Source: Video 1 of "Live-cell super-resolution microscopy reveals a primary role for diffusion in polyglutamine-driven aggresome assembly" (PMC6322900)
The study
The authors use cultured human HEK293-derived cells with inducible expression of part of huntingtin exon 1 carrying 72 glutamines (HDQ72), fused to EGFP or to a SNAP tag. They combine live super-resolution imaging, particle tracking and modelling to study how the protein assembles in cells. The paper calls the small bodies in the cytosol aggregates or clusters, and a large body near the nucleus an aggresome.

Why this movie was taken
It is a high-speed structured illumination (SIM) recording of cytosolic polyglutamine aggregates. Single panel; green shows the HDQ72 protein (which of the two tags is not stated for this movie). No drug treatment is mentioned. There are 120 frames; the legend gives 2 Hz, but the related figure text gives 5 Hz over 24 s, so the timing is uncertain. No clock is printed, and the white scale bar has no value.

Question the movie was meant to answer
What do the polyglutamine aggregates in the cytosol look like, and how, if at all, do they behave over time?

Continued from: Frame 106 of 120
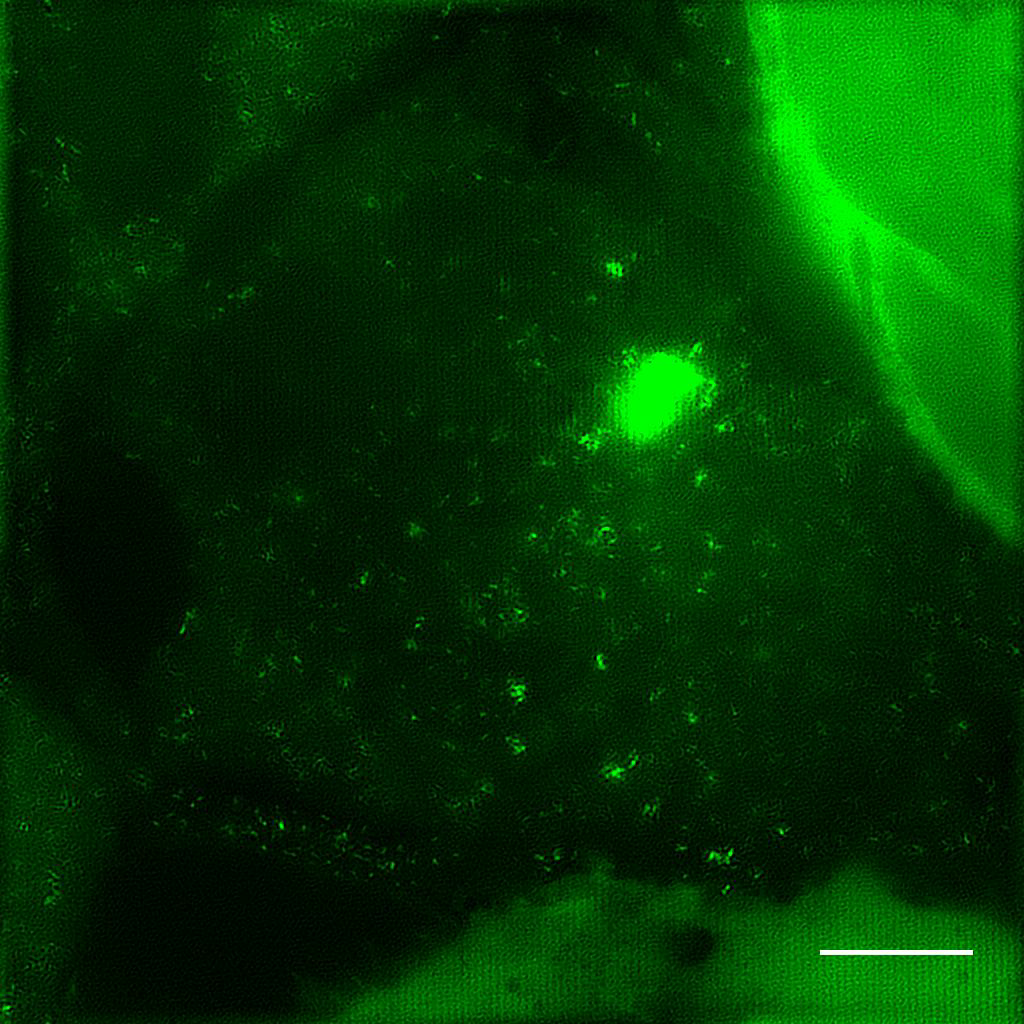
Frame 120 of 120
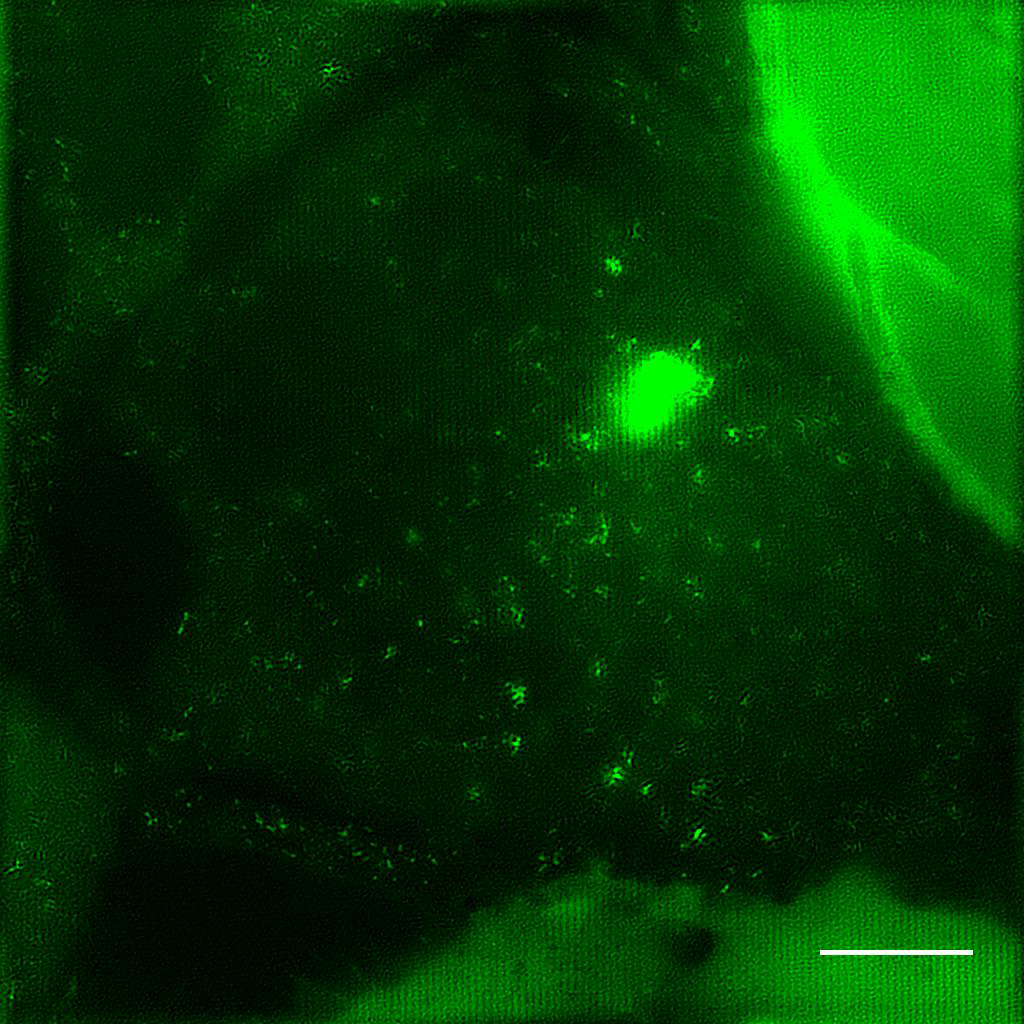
The cytoplasm lets the previously mobile cluster near the lower margin move once more. It rests early in the interval, then shifts inward and along the margin by about its own width or slightly more, while the immobile speck beside it stays put. Its earlier moves ran out and back along the margin, so changing direction and repeated pauses suit hopping between cages. A short motor pull is still possible, and the inward component alone does not show delivery to the aggresome.

The wandering cluster beside the aggresome creeps back outward by about its own width, further weakening a case for steady capture. The one beyond the aggresome and several deeper ones remain confined. A lump at the aggresome's edge fades, probably by leaving focus, while others persist.

Over the whole recording, HDQ72 clusters mostly jiggle in cages, some hop, and a few run nearly straight. The longest run followed the lower margin for about one scale-bar length, and shorter ones headed both toward and away from the aggresome. In other cells, viral nucleocapsids likewise mostly hop between traps in random directions, with brief directed motion now and then (PMC7326962). I saw no fusion with the aggresome or clear nucleation in the diffuse neighbour, so aggresome growth, if ongoing, is probably too slow or intermittent to catch here.

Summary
The central cell partitions mutant huntingtin between a dispersed pool, many small cytosolic clusters and one large body, probably the aggresome. Expanded polyglutamine tracts stick together, so assemblies can grow by taking up protein or joining others, but no growth or fusion is seen here. Over the recording (24 s at 5 Hz, 60 s at 2 Hz), most clusters jiggle and change outline: the median tracked one stays within about 8% of the scale bar, and spread grows much more slowly than free diffusion would give. Cytoskeleton and organelles probably cage them. Some hop: one beside the aggresome wanders out and back repeatedly between frames 31 and 120, and one near the lower margin jumps out, contacts a smaller aggregate, separates and returns (frames 51–91). A few run: one cluster starts from rest near frame 73 and travels along the lower margin for about one scale-bar length by frame 94 (about 4 or 10 s). The aggresome stays put. Its saturated area shrinks by nearly two thirds and small clusters fade, most likely through bleaching, with focus changes contributing, rather than disassembly. Two neighbouring cells keep their HDQ72 largely diffuse.

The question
The movie answers this partly. Cytosolic aggregates appear as many small, irregular clusters of differing size and brightness, separate from the large body (frame 1). They are dynamic but mostly confined: the bright cluster beyond the aggresome keeps its place in frames 1, 31, 61, 91 and 120. Movement is local and uneven, with occasional hops and rare directed runs. Headings are mixed: compact specks go toward the aggresome (frames 25–46) and away from it (frames 35–46), and the longest run follows the cell margin (frames 73–94). I saw no fusion or capture. In yeast, mutant huntingtin inclusions grow by random collision with small aggregates (PMC8368079); mostly undirected motion here is compatible with that, but no collision with the aggresome was caught. Uncertain timing and an unvalued scale bar prevent speeds, focus changes break up tracks, and reconstruction noise leaves the smallest shapes unresolved.

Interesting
1. Two neighbours hold diffuse HDQ72 without clear clusters throughout, one bright and one initially dimmer than the clustered cell's dispersed pool. Other work finds inclusion formation depends on concentration and time (PMC3873573), and in yeast not every cell above the threshold forms one (PMC8368079). The dim cell may be below threshold; the bright one may simply not have nucleated yet, or have more chaperone. The contrast is clear, its cause is not. Follow single cells from induction for hours, measuring concentration at first cluster.

2. Those diffuse neighbours brighten on screen while the clustered cell dims. Their frame-to-frame noise grows about threefold relative to signal, which points to rising display gain. If so, both neighbours really dim, roughly to 40–75% of their starting signal, and the clustered cell's dispersed background to about a fifth. Unequal bleaching, focus drift or lost glare could explain the difference; synthesis need not be invoked. Confidence is moderate. Check raw intensities, then compare FRAP of soluble protein, clusters and aggresome.

3. A few clusters move straighter than chance steps should allow: about four such runs, where randomly turned steps predict fewer than one. The margin run (frames 73–94) begins abruptly and keeps its heading through a pause. A motor on a track is likely, organelle towing or local flow possible; the run is sure, the mechanism is a guess. Track clusters in 3D with labelled microtubules, with and without nocodazole, a dynein inhibitor or latrunculin.

4. Two aggregates near the lower margin stay together from about frame 59 to 77 (about 4 or 9 s), then part. Contact may not be enough for irreversible joining, or they only overlapped in depth. Two-colour clusters imaged in 3D would separate these.

